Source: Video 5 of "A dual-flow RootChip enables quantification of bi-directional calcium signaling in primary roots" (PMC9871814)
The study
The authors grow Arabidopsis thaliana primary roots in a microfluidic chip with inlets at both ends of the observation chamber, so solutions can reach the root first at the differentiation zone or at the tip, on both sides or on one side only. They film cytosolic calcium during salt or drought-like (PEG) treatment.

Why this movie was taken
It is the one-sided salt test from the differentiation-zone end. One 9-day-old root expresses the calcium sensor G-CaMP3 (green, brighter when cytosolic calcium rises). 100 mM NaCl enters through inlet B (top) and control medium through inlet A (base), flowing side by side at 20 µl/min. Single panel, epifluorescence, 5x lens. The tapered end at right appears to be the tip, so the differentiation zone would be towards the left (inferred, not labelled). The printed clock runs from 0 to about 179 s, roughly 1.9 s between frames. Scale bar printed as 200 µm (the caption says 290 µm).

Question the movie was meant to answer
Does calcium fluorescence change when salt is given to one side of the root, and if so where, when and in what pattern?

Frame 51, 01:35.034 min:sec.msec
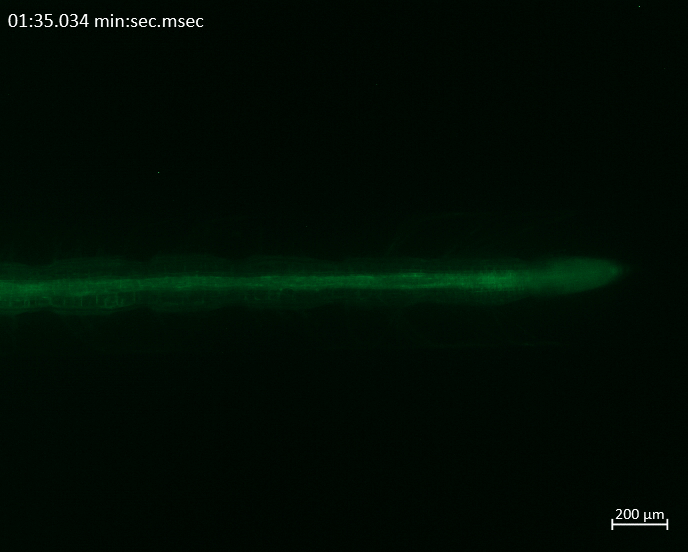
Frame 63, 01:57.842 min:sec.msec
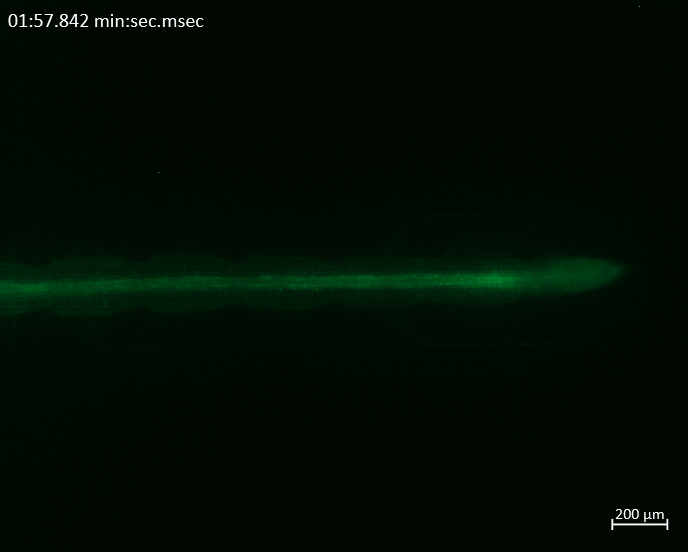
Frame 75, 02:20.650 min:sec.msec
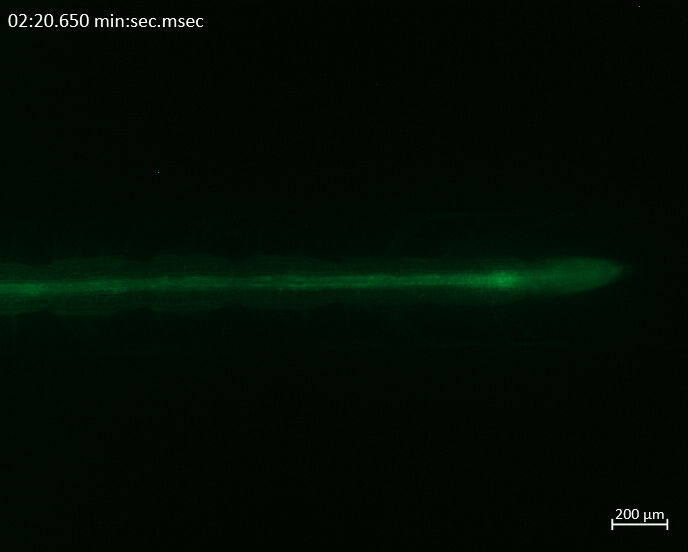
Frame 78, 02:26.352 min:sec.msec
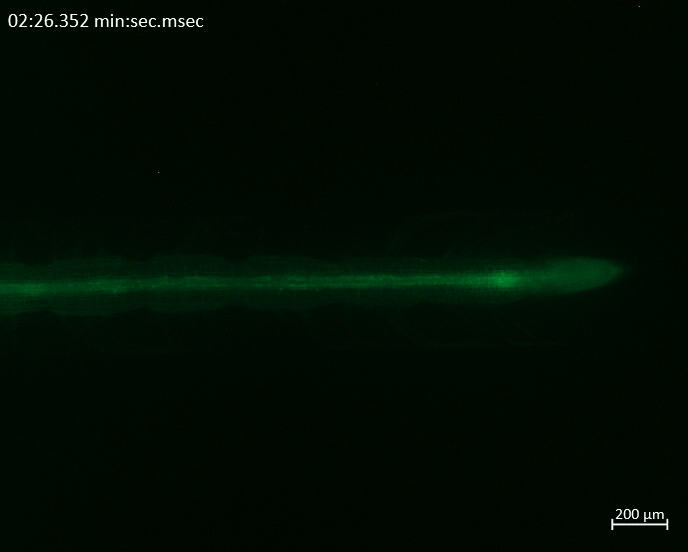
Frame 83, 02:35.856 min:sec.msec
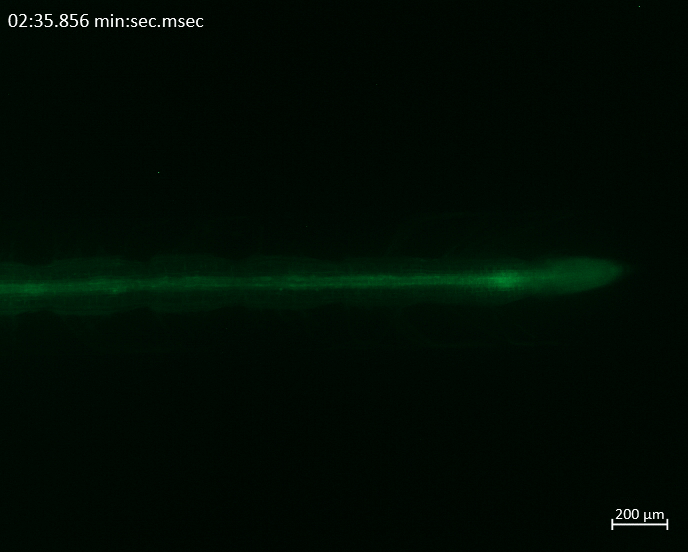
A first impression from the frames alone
A second, slow interior signal moves toward the tip and seems to slow. Seen: after the outer tissues have largely faded, the stele 0.65-0.8 mm behind the tip brightens from about 80-95 s, tops out near 105 s, and the high then appears as a compact core about 0.45 mm behind the tip by 140 s and 0.40 mm at the end. The first step is roughly 250 µm in 35 s, the last about 50 µm in nearly 40 s, so the movement appears to slow. Summed light rises locally while the older root falls, and the core gains on its tipward side while losing on its shootward side. Inference: sodium, water loss or a vascular calcium relay spreads inward and tipward; slowing would suit diffusion or a barrier at immature vasculature. Focus on dense cytoplasm remains a partial rival.

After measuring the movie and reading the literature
Late inner-root calcium glow creeps toward tip
After salt reaches one side of an Arabidopsis root and the outer cells flash and fade, the central strand brightens a second time and, in this one root, its brightest spot creeps about 60 µm toward the tip; the source paper already reports a second tipward wave in this tissue.

Limits first. The calcium identity and the cause of the late signal cannot be tested here: one single-colour sensor, one root for this condition. The moving core is seen in 1 of 5 movies examined by name.

After one-sided salt the whole root flashes at about 45 s and fades. The inner strand dips at 67-76 s and then brightens again by 7-38% in 11 adjacent windows, about 1.1 to 0.3 mm behind the tip, while the flanks change by -21 to +2%. Late in the movie, total light 320-380 µm behind the tip rises 16% (11% after normalising to a neighbouring zone) while 510-650 µm loses about a quarter. The brightest spot creeps from 431 to 372 µm behind the tip. The root does not shift along its axis, nothing saturates, and hairs keep their pattern. The control shows no stele-specific rise. So the second inner signal is real and is not merely fading cortex.

The first reader's '250 µm in 35 s' is not travel. The peak already sits near 432 µm at 76-105 s, and the stele near 900 µm has its own weaker maximum. Slowing is not established: speeds run 0.31, 1.36, 0.62 µm/s, and straight-line and square-root fits are equally good within 0.5 µm. Diffusion, relay and barrier stay untested.

The other movies weaken a general claim. One-sided PEG (V6) has a delayed stele rise, but it moves shootward. Both-sided salt (V1) is mixed with a second outer burst. Tip salt (V7) shows stele brightening spreading tipward in mature tissue but no dip-and-rise in 28 windows.

The source paper already states the main finding: a secondary calcium wave moving to the tip through the stele at 5.2 µm/s, n=10, citing this movie. Figure 4C shows the core and the slanting streak; Figure 3E shows the spot nearer the tip at 3 min. Its averaged traces show only a small second hump near 100 s with wide spread. My 1-2 µm/s is slower than the published speed; it may be the wave's tail or another measure of the front (inference).

The main open rival is pH. Salt raises cytosolic pH in meristem and vasculature within minutes (PMC9960406), and the sensor is pH-sensitive (established knowledge). That rise is sustained, whereas the stele farther back rises and falls, which favours calcium there; the persisting core could be either.

What remains new is the slow creep of a compact core in one root, plotted in the paper but not discussed. Low score: the wave itself is in print.

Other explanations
1) Cytosolic alkalinisation brightening the pH-sensitive sensor (about 18% as main cause). For: PMC9960406 finds 100 mM NaCl raises pH in meristem/elongation zone within 2-3 min and relatively in the vasculature; the core at 320-380 µm is still rising at the end. Against: that rise is sustained for 40 min, whereas stele at 430-650 µm rises and falls here. Not excluded.
2) Unmasking of a dense, constantly bright stele as the outer tissue fades, or focus change (about 8%). For: V1 and V7 have a bright stele from frame 1; flank wall contrast halves (0.12 -> 0.06). Against: stele rises 7-38% and summed light rises locally, also after normalisation; contrast had already fallen by about 65 s; hair pattern correlates 0.89-0.96; no axial shift.
3) Sensor concentration by shrinkage (about 4%). Against: no displacement; the shootward side falls again.
4) Sodium diffusion along the stele is a possible cause, not an alternative signal. Linear and square-root fits are indistinguishable. V6 shows a delayed stele rise with PEG, so sodium addition is not required for such a rise in that root; it moves the opposite way, so it may be a different event.

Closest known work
Nearest: PMC9871814 (source, opened): same root, secondary tipward stele wave, n=10. Differs: faster (5.2 µm/s), core not mentioned. Left as new: only the slow creep of a compact core, in one root. PMC9960406 (passages opened): 100 mM NaCl raises cytosolic pH in meristem/elongation zone and vasculature; same salt and zones, but pH and sustained. PMC7503278 (passages opened): cell-type GCaMP3 roots with NaCl; late elongation-zone transients (>10 min) in UBQ10:GCaMP3, none in the endodermis line; no stele wave described in the passages read. A sodium-specific stele calcium signal (Steinhorst 2022) is from memory only, not found in the searches.

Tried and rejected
Drift, saturation, repeats, focus. Unmasking tested by summed light, stele/flank ratio and normalisation: insufficient alone. The 250 µm jump: two separate maxima. Steady slowing: speeds not monotonic, linear and square-root fits alike. My own earlier claim of a delayed stele rise in 3 of 3 stressed movies: withdrawn after a check (clear in V6 only, mixed in V1, 0 of 28 windows in V7). Same core elsewhere: not found. Viewing other4 with view_frames failed.

